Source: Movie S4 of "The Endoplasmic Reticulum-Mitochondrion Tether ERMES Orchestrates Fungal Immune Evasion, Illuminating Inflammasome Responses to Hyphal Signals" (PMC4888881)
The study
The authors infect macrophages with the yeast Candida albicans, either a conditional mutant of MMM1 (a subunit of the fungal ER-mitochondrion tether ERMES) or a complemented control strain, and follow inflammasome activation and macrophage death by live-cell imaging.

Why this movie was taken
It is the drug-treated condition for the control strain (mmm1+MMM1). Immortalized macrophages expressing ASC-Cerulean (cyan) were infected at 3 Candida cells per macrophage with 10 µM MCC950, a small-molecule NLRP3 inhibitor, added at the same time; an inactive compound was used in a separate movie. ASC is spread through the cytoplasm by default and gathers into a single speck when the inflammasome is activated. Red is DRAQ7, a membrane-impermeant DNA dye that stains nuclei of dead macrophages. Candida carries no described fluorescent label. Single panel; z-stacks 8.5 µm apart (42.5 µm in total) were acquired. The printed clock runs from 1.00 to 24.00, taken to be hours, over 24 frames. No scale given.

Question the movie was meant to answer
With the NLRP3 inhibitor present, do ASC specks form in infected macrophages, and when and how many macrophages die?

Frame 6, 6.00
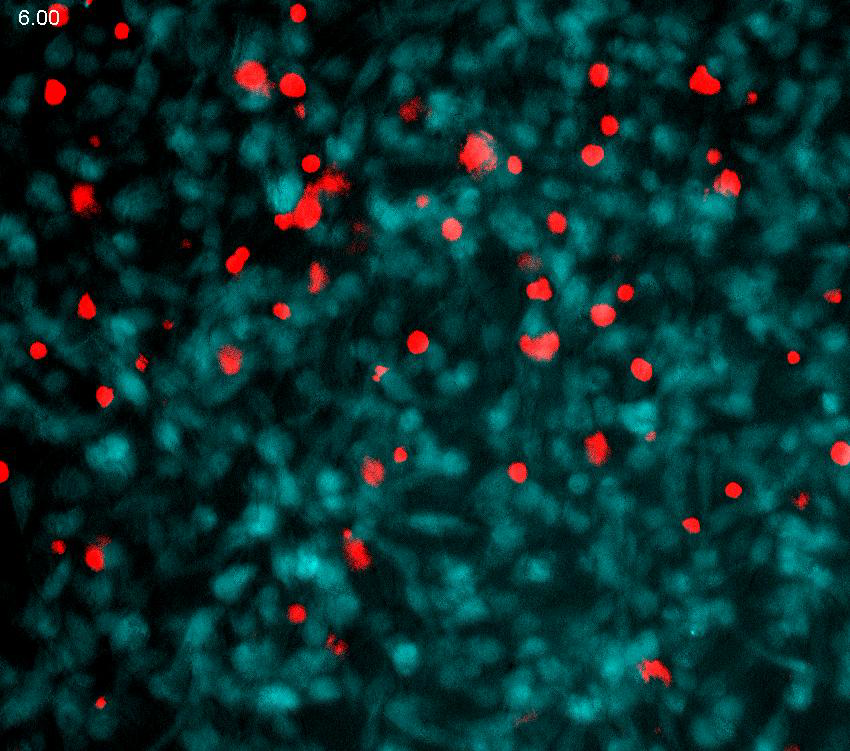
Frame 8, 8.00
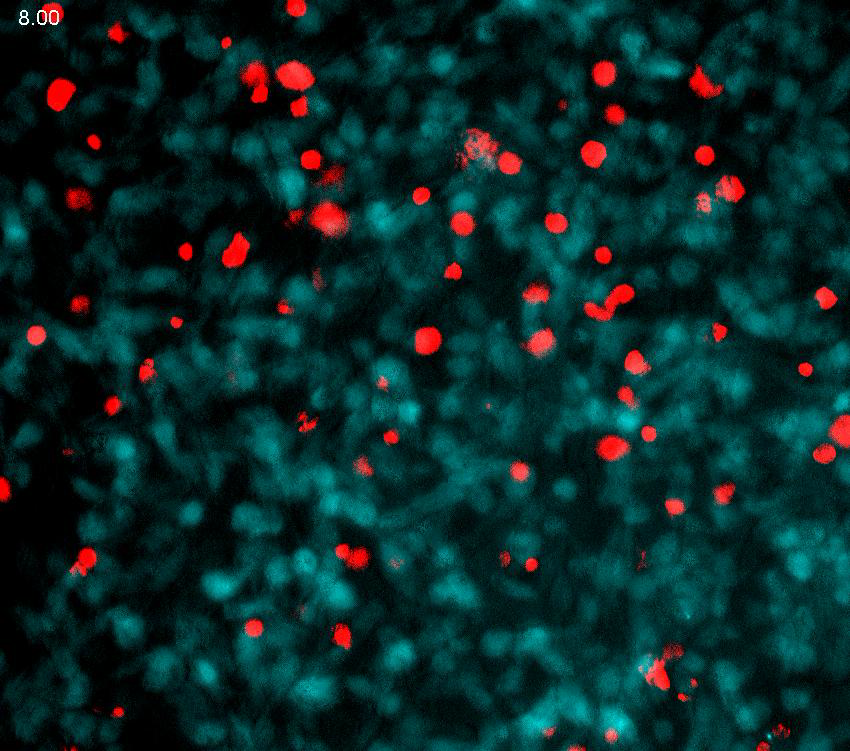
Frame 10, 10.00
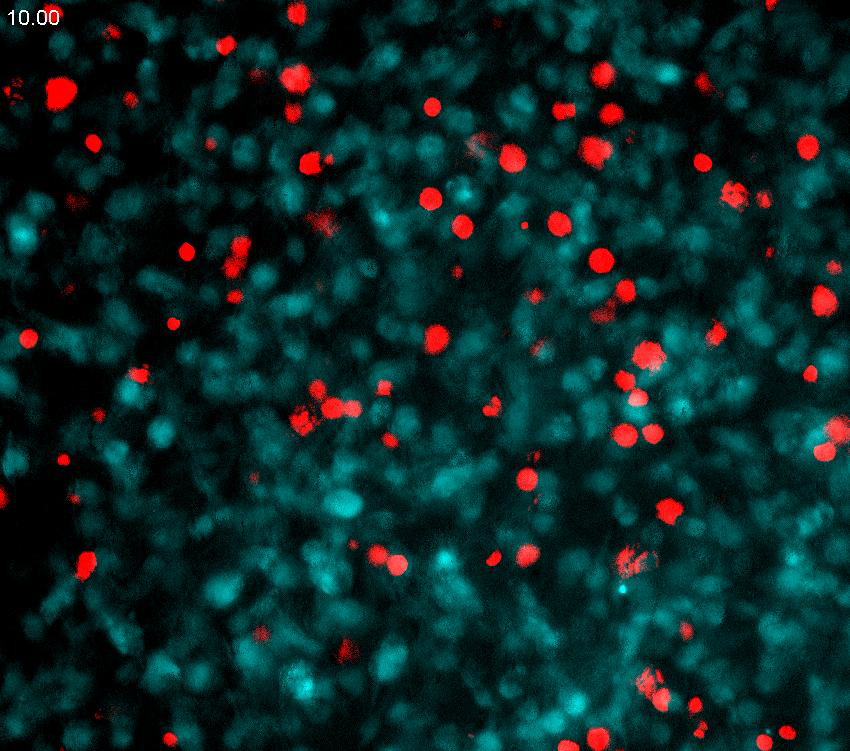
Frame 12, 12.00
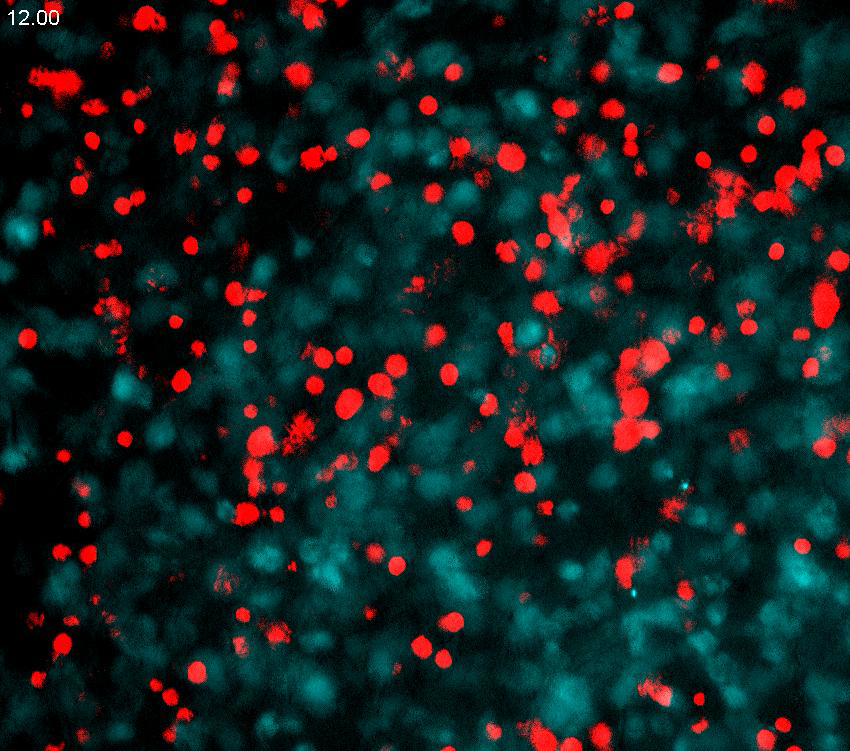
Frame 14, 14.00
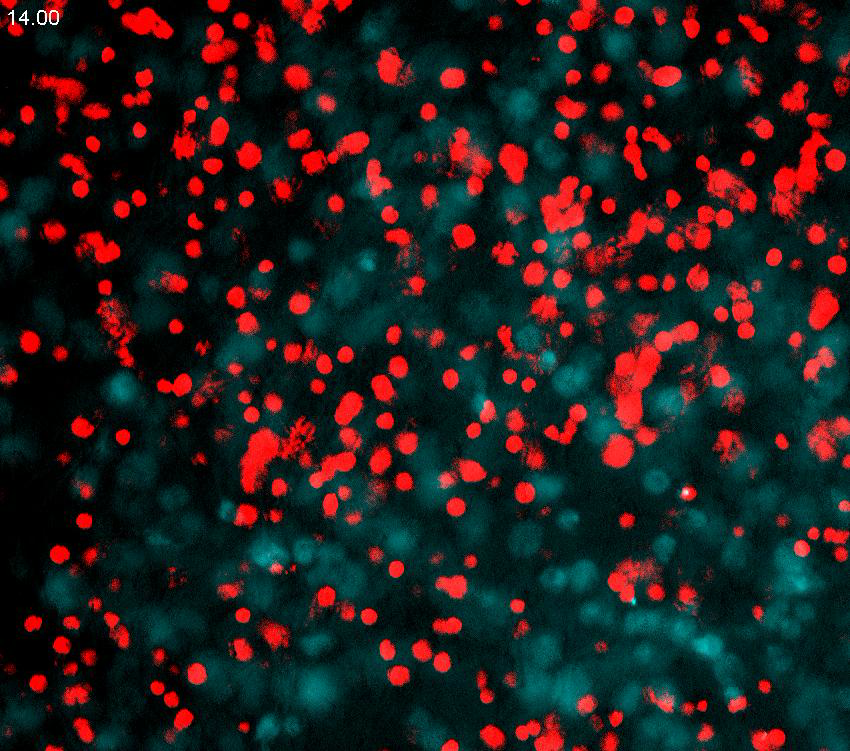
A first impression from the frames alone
The second death wave builds locally around small groups of existing corpses before it becomes general. At 9 h the centre-left site holds mainly a fragmented DRAQ7 remnant. At 10 h a few stained nuclei lie beside it, and at 11 h a loose group of roughly ten occupies the same neighbourhood, while much of the surrounding layer still holds diffuse ASC. A second group grows at 10-12 h around nuclei already dead on the right and becomes the elongated cluster. This looks like focal, neighbour-to-neighbour expansion followed by a general wave. By inference, the foci may be escaping fungal colonies, local nutrient sinks, or lytic release that sensitises neighbours. Uniform starvation alone would not predict such foci. The layer is nearly still by then, so drift of corpses explains the growth less well than it would earlier. Few foci are visible, so chance clustering is not excluded.

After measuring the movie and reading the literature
Second death wave starts patchily, near fungal clumps
When Candida kills a whole macrophage layer in its second death wave, the first deaths are modestly clumped, and in the one companion movie where fungus can be seen, cells in dense clumps of fungus and macrophages died about an hour earlier whether or not dead cells lay nearby.

Candida kills macrophages in two waves, and the second takes the whole layer without the inflammasome. The first reader saw that wave start around small groups of corpses. What the claim most needs, the position of the fungus in this movie, cannot be had: Candida is unlabelled and no brightfield is shown.

Of the two named sites, one fails. The right-hand group stays at six nuclei from 9 to 11 h and mostly swells and merges. The centre-left group grows from 2 to 15 nuclei at 9-13 h, with 3 of 16 living cells dying at 10 h against 10 of 387 elsewhere, but so strong a site turns up by chance often enough (p 0.07 or 0.46). Better foci lie at upper right: 9 of 14 cells at 11 h, p 0.002. Across the field, new deaths lie nearer to corpses than later deaths do in 4 of 7 hourly steps, 3 of 7 within blocks, by about 12% at 12 and 13 h; deaths at 11 h do not. A simulation shows that the test can see contagion and stays quiet without it. The patchiness is therefore modest.

The other two control-strain movies show it too, though S3 loses it within blocks. S1 shows the culture in brightfield. There, among 808 cells, those in the darkest quarter of fungus-and-macrophage texture die at 9.8 h on average and those in the clearest at 11.0 h. The link is absent at 0-1 h, builds as hyphae grow, and survives changes of threshold and half-fields. In a hazard model texture matters (z 10.8) and nearby corpses, recent or old, do not.

Several results pull the other way. Texture explains only about a tenth of the variation. S3 keeps a link to early corpses and has no same-frame excess. The mutant movie S2 has clumps without a wave and no texture link, though its nuclei could not be tracked well. S4 frames are depth projections, in which crowded cells pile up.

So, in S1, the wave starts first in dense patches; that the same explains S4 is inference, at about even odds. Fig 2 shows nearly all macrophages infected, so patches differ in amount or crowding. Contact, toxin and local starvation are untested. The source plots population curves only, and later work ascribes the wave to glucose starvation by escaped fungus. A patchy start fits that account: a spatial detail of a known process.

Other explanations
(1) Spread from corpse to neighbour, about 10% as main cause in S4. For: 4 of 7 steps in S4; fixed early corpses still predict death time in S3 (rho 0.12, 0.19, 0.15 for corpses at 8, 9, 10 h; p 0.024, <0.001, 0.008) and weakly in S4 (0.095 p 0.06; 0.118 p 0.02; 0.126 p 0.014); in S3 this survives control for cell density (0.178, 0.135). In S1, pairs 15-25 px apart show a small excess at 0.3-0.8 h delay (1.16, z 2.2). Against: no recent- or old-corpse effect in the S1 hazard model, no clear one-frame lag excess in S4 within 30 px or in S3. Hourly frames cannot exclude it. (2) Clumped or stacked macrophages in an extended-depth projection, about 20%. For: in S4 denser places die earlier (rho -0.19) and density lowers the corpse-distance link from 0.118 to 0.078; the right cluster looks like merging. Against: final-nucleus density does not predict death time in S1 (0.01). (3) Chance, about 15% for the field signal, likelier for the named centre-left site. (4) Drift or late detection, about 5%: median displacement 4.7 px at 9->10 h and 3.2 px at 10->11 h, reduced by exclusions. Perfectly uniform starvation does not predict patches; starvation by patchy consumers does, and belongs with the best explanation.

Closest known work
Nearest: PMC7433900 (opened in passages): phase II death of Candida-infected macrophages, including the same ASC reporter line in that study, comes from glucose starvation once escaped fungus multiplies. Same wave; no spatial map in the passages read. Left as new: the order in space within one field (S1), and its lack of dependence on corpses. PMC4888881 (source, opened): same movies, population curves. PMC6189146 (opened in passages): candidalysin and hyphal piercing as other causes of damage, no neighbour analysis found. PMC8602704 (opened in passages): hyphae breaking out of single cells. PMC11947162 and PMC9987993 (not opened, listings only): contact spread of ferroptosis; review of sensing neighbouring death.

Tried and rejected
Drift (14 and 20 px exclusions); broad gradient (R2 0.06, block relabelling); counting corpses within 60 px (same direction); fixed 8-h corpses (weak in S4, p 0.06; clearer in S3); detection threshold; mutant brightfield movie as negative control (tracking too poor). In S1 the corpse-distance test is significant at 7-9 h (26.9 vs 32.0, 25.3 vs 27.3, both p 0.007) but absent in the next 4 steps; the hazard model at 8-14 h finds no corpse term even with texture shuffled (0.08, 0.09; about 1.2-1.4 null SD), so the S1 corpse signal is small to begin with. The granular remnant at centre-left brightens from 178 to 719 px at 8-12 h: fungal clump or blurred nucleus, not decided, and neighbours enter the box. One S1 script crashed and was rerun.

